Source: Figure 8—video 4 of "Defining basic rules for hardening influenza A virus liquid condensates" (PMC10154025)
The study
Influenza A virus ribonucleoproteins (vRNPs: viral RNA, nucleoprotein NP and polymerase) gather in cytosolic viral inclusions with liquid properties, in association with the host protein Rab11a. The authors change temperature, the concentration of vRNPs or Rab11a, or vRNP interactions, and test what this does to the inclusions' material properties.

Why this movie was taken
It is part of a coarsening assay in cells with impaired Rab11a. Human A549 cells stably expressing dominant-negative GFP-Rab11a (Rab11a-DN) were transfected with mCherry-NP and infected with PR8 virus. At 12 h post-infection they received 5 µM nucleozin, a compound that binds NP and sticks NP molecules together, for 10 min before imaging; DMSO was the control, in separate movies. Only the mCherry-NP channel (red, proxy for vRNPs) is shown, in one panel. The red box is not explained; it probably marks a region enlarged in the figure. One frame per second, about 2 min; clock in h:min:s. Scale bar 10 µm.

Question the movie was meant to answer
How is NP distributed in these nucleozin-treated cells, and how do any NP-containing structures behave over time, including if they come into contact?

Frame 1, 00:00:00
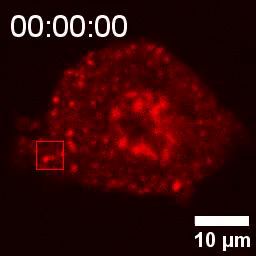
This is a single A549 lung epithelial cell late in influenza infection. vRNPs assembled in the nucleus are exported to the cytosol, where the polymerase normally engages active Rab11a on recycling-endosome membranes. In other work, this association concentrates vRNPs into liquid inclusions that fuse, divide and exchange material, probably helping the eight genome segments meet. Here dominant-negative Rab11a blocks that route, and earlier work found NP then spread diffusely through the cytoplasm (PMC6456594). Nucleozin bridges NP molecules, so the experiment asks whether vRNPs can be stuck together without functional Rab11a, and whether the resulting bodies coalesce like liquid or hold their shapes like solid.

Ten minutes into the drug, cytosolic NP is in two states: a diffuse pool, and many discrete puncta, roughly a micrometre or less across, scattered through the cytoplasm and along the cell margin. A third pool is nuclear: the larger, irregular NP masses lie inside the roughly 13 µm nucleus, which the companion GFP channel of this same cell shows as a GFP-poor disc, and the dark area they surround is probably a nucleolus. These masses are therefore unexported NP, not cytosolic inclusions. The boxed structure near the cell edge is elongated, possibly two touching bodies that have not rounded up. The DMSO companion cell has no such cytosolic puncta, so nucleozin is the likely cause of the clustering, but one still image cannot reveal material state.

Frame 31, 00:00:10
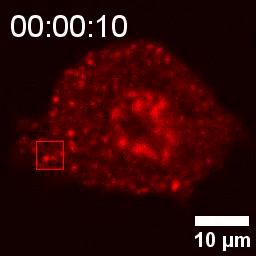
Most NP clusters hold their positions and neighbours over these ten seconds, as expected if they are poorly mobile and not carried along microtubules. The puncta along the cell margin can be matched one to one, with shifts of only a fraction of a micrometre, and I see no clear fusion, splitting or long directed run. Impaired Rab11a probably removes one route for vesicle-driven movement, while nucleozin cross-linking may make the clusters larger and stickier; this movie alone cannot separate the two.

The boxed body keeps a bright end with a fainter arm and does not round up. A low-viscosity liquid body of this size would be expected to relax within seconds: in the paper's untreated control with normal Rab11a, two touching inclusions become one rounded spot in about 4 s. A persistent uneven shape therefore hints at stiffened material. Ten seconds is short, though, and tethering or unresolved neighbouring clusters could look the same. The NP masses inside the nucleus also keep their outlines, but NP held among chromatin can look uneven without being a stiff condensate, so they do not test material state.

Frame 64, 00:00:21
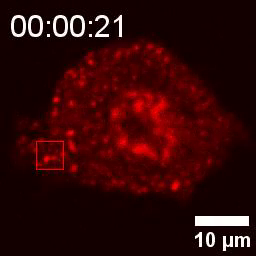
One contact between NP clusters opens while the rest remain nearly arrested. In a small group along the cell margin, a row of puncta has been continuous with a neighbouring column. At about 12–13 s the NP link between them weakens and the row draws back into a short slanted streak, leaving a gap that lasts to 21 s. Bodies that had coalesced would not be expected to separate so cleanly; loosely attached neighbours pulling apart, or a linking punctum leaving focus, would look like this.

Elsewhere, close neighbours stay as they were. Two puncta touching or nearly touching at the margin keep the same two-lobed outline, and the boxed body still has its bright end and side arm. Persistent contact without coalescence is what I would expect if nucleozin-bridged NP cannot rearrange fast enough for surface tension to merge the bodies. It is weaker evidence where the puncta may only be close, separated by a gap below the resolution or lying at different depths. Fainter puncta deeper in the cytoplasm come and go, probably through small movements in and out of focus, so I do not count them as assembly or dissolution. The diffuse NP pool also persists, with no clear sign of its draining into the clusters.

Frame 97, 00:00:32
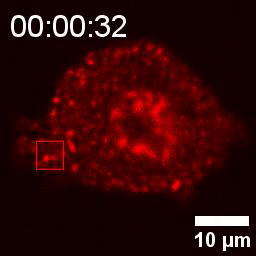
The NP clusters remain stuck in place to about 32 s, with no clear fusion, splitting or directed run. The two-lobed pair at the cell margin is still two-lobed, and the boxed body keeps its bright end and fainter arm. The NP masses inside the nucleus are equally unchanged, so no visible redistribution of nuclear NP accompanies this.

What motion there is looks like local jostling. In a small group of puncta along the margin, neighbours shift slightly and look more or less joined from moment to moment, but no single rounded body results. Clusters are therefore probably confined by the crowded cytoplasm and cytoskeleton, though not completely immobile.

This limits the test of material state: well-separated puncta seldom meet, so their failure to fuse says little about stiffness. The stronger evidence comes from the bodies already in apparent contact, which have now failed to round up for half a minute; slow, viscous relaxation or tethering still remains possible.

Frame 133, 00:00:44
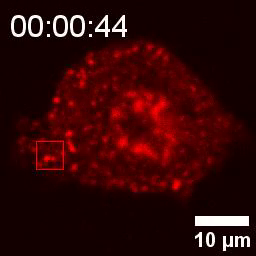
The NP clusters still hold their places and outlines at 44 s, so this interval mainly extends the arrest. The informative spot is the small group of puncta along the margin that was jostling earlier: its members now line up as a short, beaded chain, and over these twelve seconds the chain neither rounds up nor clearly comes apart. Liquid droplets in real contact would tend to pull into one body, so the chain fits clusters that stick without flowing together, though tethering to a shared structure or gaps below the resolution could look the same.

The boxed body remains elongated, but its NP signal is now spread more evenly between the bright end and the arm. That is probably a small tilt or focus shift; slow internal rearrangement is possible, and one such change cannot separate them. The two-lobed pair keeps its uneven shape, the nuclear NP masses are unchanged, and the diffuse NP pool persists.

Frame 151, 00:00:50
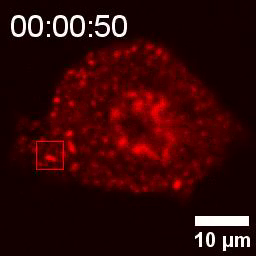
The NP clusters are still largely arrested at 50 s, and the most informative change is in the boxed body. Over the last few seconds its bright end and arm give way to a smoother, more compact short rod, tilted relative to its earlier axis. A stiff body pivoting in the crowded cytoplasm, perhaps partly out of focus, would probably do this. Partial drawing together of two touching bodies is also possible, so the change does not by itself prove stiffness. The body has still not become round, which argues against fast, low-viscosity coalescence.

The beaded chain near the margin dims and its links look looser, but its members stay in place, so I read this as local jostling or focus drift, not clear splitting. The two-lobed pair remains two-lobed after about 50 s of apparent contact, and the NP masses inside the nucleus are unchanged.

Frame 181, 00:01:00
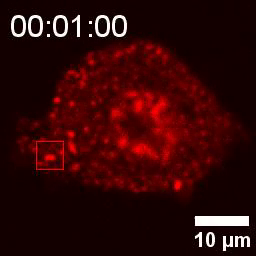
The boxed NP body turns without rounding up. Over these ten seconds its long axis swings from tilted to nearly level, mostly after about 55 s, while it stays a short rod about 2 µm long. A rod that changes direction but keeps its length is probably pivoting as a unit, which favours my earlier pivoting reading over continued drawing together of two bodies. A tilt in depth could still alter its apparent shape, and the earlier loss of its arm remains unexplained.

Elsewhere the NP clusters jostle without coalescing. In the group along the margin, several puncta form a hooked arc beside a beaded chain, and both stay uneven instead of collapsing into one drop. Just inward of the box, a punctum and an elongated body shift slightly but remain separate. The two-lobed pair is still two-lobed at one minute, so any relaxation must be slow; stiff, nucleozin-bridged NP would explain this, but tethering is not excluded.

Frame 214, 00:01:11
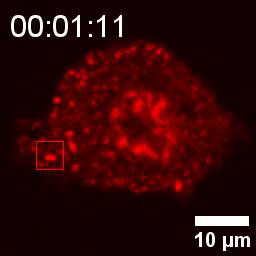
The NP clusters stay arrested through this interval, with no clear fusion, splitting or directed run. The boxed rod, which had just swung level, stops turning and keeps its roughly 2 µm length for about ten seconds. A pivot that starts and then stalls fits a body nudged within a confining cytoplasm or held by a tether. Its lasting elongation makes continued drawing together of two liquid droplets less likely, although very slow relaxation would look the same over this time.

The two-lobed margin pair becomes somewhat stubbier after about 1 min 6 s, though its brighter lobe and fainter neighbour can still be told apart. In the group along the margin, the hooked arc and beaded chain keep their layout while their links brighten and fade, as expected from jostling or small focus shifts. Just inward of the box, the punctum shifts slightly but stays separate from the elongated body. Sticking without flow is still the best reading, but no new collision occurs here to test it.

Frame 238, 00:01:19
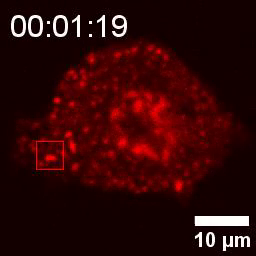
The two-lobed NP pair at the cell margin stops being two-lobed. After more than a minute of little change, its bright lobe shifts toward its fainter neighbour between about 1 min 12 s and 1 min 16 s, and the two become one compact oval that is still single at 1 min 19 s. The pair's length drops from about 2 µm to 1.7 µm while its total NP signal stays roughly constant. This is the best candidate so far for coalescence, so these clusters may not be fully solid. A sudden change after long stasis would also be expected if a stiff pair swivelled until one lobe lay above the other, and a single focal plane cannot separate the two. A fainter spot beside the pair fades over the same seconds; it may have joined or moved out of focus.

The other clusters remain arrested. The boxed rod stays level and elongated, now nearly 20 s after it stopped turning. In the group along the margin, the hooked arc draws into a slightly tighter curve while the adjacent chain resolves more clearly into separate beads. Such contacts, tightening and loosening without one smooth body forming, suggest small rearrangements between sticky clusters, or slight focus shifts.

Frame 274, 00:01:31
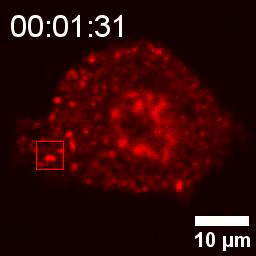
Two neighbouring NP puncta at the cell margin become linked near the end of this interval, giving a contact test whose start can be seen. They stay distinct until about 1 min 27 s. From 1 min 28 s NP signal bridges them, and at 1 min 31 s they form an uneven, bent streak instead of a rounded drop. Bodies that stick on touching but do not flow together would look like this, as nucleozin-bridged NP is expected to. Only about three seconds of contact are seen, however, so slow coalescence is still possible, as is a third cluster drifting into focus between them.

The former two-lobed pair stays a single compact oval. The boxed rod keeps its level orientation but becomes slightly shorter and wider, while a faint NP spot becomes clearer beside it without touching it. Slow drawing together of a stiff or very viscous body could do this, and so could a small tilt. In the margin group, the arc and chain blur together again but remain uneven, which supports reversible jostling or focus shifts over progressive fusion.

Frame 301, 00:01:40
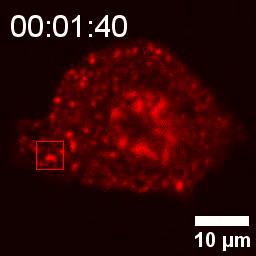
The two NP puncta that had linked at the cell margin draw partly apart again, so their contact has not led to fusion. The bridging NP signal weakens within a few seconds, and two spots are resolved by about 1 min 35 s and still at 1 min 40 s. The gap stays shallow, however: NP signal between them is roughly 60–80% of the fainter spot, against about a third before they met. They may be lightly attached or simply closer than before. Low-viscosity droplets that had truly joined would be expected to round into one body, not return to two. The pair may have touched without mixing, as stiffened surfaces would, or passed close together at different depths.

Elsewhere the NP clusters remain arrested. The boxed rod stays level and elongated, with a slightly uneven outline, about 40 s after it stopped turning. The former two-lobed pair is still one short oval, with a faint second spot flickering beside it near 1 min 38 s. In the margin group, the arc curls and loosens again beside its beaded chain without collapsing into a drop, which fits local jostling of bodies that keep their identities.

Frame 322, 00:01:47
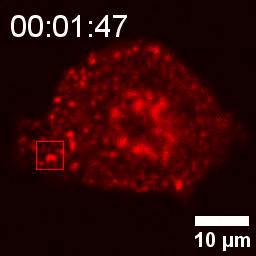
Two sets of neighbouring NP clusters come into apparent contact, and neither rounds into a single drop. At the cell margin, the two puncta that linked and partly parted earlier are resolved at 1 min 40 s, bridged again by about 1 min 43 s, and form an uneven, bent streak that lasts to 1 min 47 s. They probably meet repeatedly while keeping their identities.

Just inward of the box, the punctum and elongated body, always divided by a clear dip in NP until now, join end to end at about 1 min 45 s to 1 min 47 s into a bent body roughly 3 µm long, in which a shallow waist still marks the junction. Bodies that touch without flowing would look like this, as expected if nucleozin holds NP in a stiff network. Contact has lasted only a few seconds, though, and overlap in depth remains possible.

The boxed rod remains elongated and the hooked arc stays uneven, so these older contacts still argue against fast coalescence. The former two-lobed pair is harder to read: it is mainly one bright spot, but a faint second spot reappears beside it near 1 min 46 s, so its earlier merging may have been a swivel in depth or only partial.

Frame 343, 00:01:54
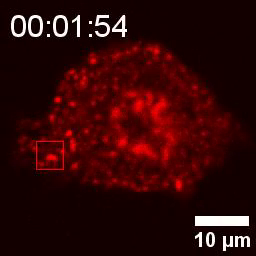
The end-to-end contact just inward of the box is reversible: the punctum and elongated body stay joined for a few seconds, part at about 1 min 51 s, and are clearly separate NP bodies by 1 min 54 s. Like the margin pair that linked and partly parted earlier, they regain their identities instead of rounding into one drop. Surfaces too stiff to flow into each other would behave this way, probably because nucleozin locks NP into a network, although a near miss at different depths could look the same.

The bent streak at the margin remains uneven about ten seconds after its bridge appeared, so this longer apparent contact has not rounded up either. The boxed rod stays elongated with a slightly arched outline. In the margin group, the lower beads of the chain blur into a more compact oval by 1 min 54 s; this could be close packing, focus shift or the start of merging, and is too brief to call fusion.

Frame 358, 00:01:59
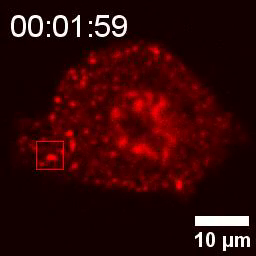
The compact oval in the margin group opens back into an uneven chain, so its beads had not begun lasting fusion at 1 min 54 s. Elongation returns within a few seconds and is clear by 1 min 59 s. NP bodies that crowd together and then separate again probably keep stiff surfaces, although a brief shift in focus could also explain the oval.

Most other contact tests point the same way. The bent streak at the margin is still uneven about 16 s after its bridge appeared, and the punctum inward of the box stays apart from its elongated neighbour. Two bodies are less clear. The former two-lobed pair ends as one bright spot with a faint, flickering neighbour, shorter than at the start. The boxed body has also become shorter and wider over the movie, though it is still wider than tall. Both may have partly merged, very slowly by the standard of the seconds that liquid inclusions take, or turned in depth.

Over two minutes, NP therefore persists as many small, confined clusters that touch mostly without visibly coalescing. This fits nucleozin-hardened vRNP aggregates forming despite impaired Rab11a. The companion DMSO-treated Rab11a-DN cell shows diffuse cytosolic NP without puncta, so the drug is the likely cause of clustering. It offers no bodies to collide, however, so the hardening itself has no matched control here.

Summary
In infected cells, vRNPs leave the nucleus and normally use active Rab11a to gather into liquid inclusions. Here Rab11a is impaired and nucleozin links NP molecules. From the first frame, cytosolic NP is split between a diffuse pool and many small puncta, while larger irregular NP masses lie inside the nucleus around a dark area, probably a nucleolus. This organization lasts two minutes. Most puncta only jostle: bright, trackable ones shift by about 0.3 µm in a minute, with no clear directed run, so they are probably confined by cytoplasm or tethers.

A row of margin puncta detaches from its neighbours at 0:12–0:13. The boxed body turns between 0:44 and 1:00 and slowly becomes shorter and wider. The two-lobed margin pair, stable for over a minute, becomes one compact oval at 1:12–1:16, with a faint second spot reappearing at times after 1:38. Two other margin puncta link at 1:28, partly part by 1:35, and bridge again from 1:43 to the end without rounding. Inward of the box, a punctum and an elongated body join at 1:45–1:47 and separate by 1:54. These bodies mostly resist flow, as expected of nucleozin-hardened vRNP aggregates.

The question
Cytosolic NP forms many small, scattered puncta above a diffuse background. The DMSO companion cell, also Rab11a-DN, has diffuse cytosolic NP and no puncta, so nucleozin is the likely cause of clustering. In the companion GFP channel of the treated cell, NP puncta show no tendency to sit on the brighter GFP bodies, which fits clustering without a Rab11a platform.

The movie answers the distribution question clearly and the contact question partly. The puncta move little, and apparent contacts mostly produce uneven chains or streaks, or come apart, without rounding. The best evidence is the reversible contact at 1:45–1:54 and the bent streak from 1:43. In the paper's liquid control, with normal Rab11a and no drug, two inclusions become one rounded spot in about 4 s. Two cases here are ambiguous: the margin pair at 1:12–1:16 and the boxed body (compare 0:00 and 1:59). Each could be partial, slow merging or turning in depth. One cell per condition, overlap in depth and very slow flow limit the conclusion.

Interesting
1. The nuclear NP is more coarsely clumped than in the DMSO cell, whose nucleus is also NP-rich but smoother. Nucleozin may therefore also aggregate NP before export. My confidence is low, with one cell each and different brightness. Z-stacks with DNA and nucleolar markers, before and after adding the drug to the same cell, would decide.

2. The boxed body turns mainly between 0:44 and 1:00, then stops. An intermittent push or a tether could do this, so motor or cytoskeletal forces may still reach aggregates when Rab11a is impaired. I am moderately sure of the reorientation, but unsure of its cause. Fast 3D tracking with nocodazole or latrunculin would test it.

3. The contacts have different outcomes: one is lost in seconds, one persists without rounding, and the two-lobed pair compacts suddenly after a minute of stasis. Clusters may vary in how much nucleozin cross-linking they carry, or their surfaces may be only weakly adhesive. This is speculative, because turning and near misses in depth look the same. 3D imaging of contact lifetimes across nucleozin doses, with photobleaching to measure internal exchange, would test it.

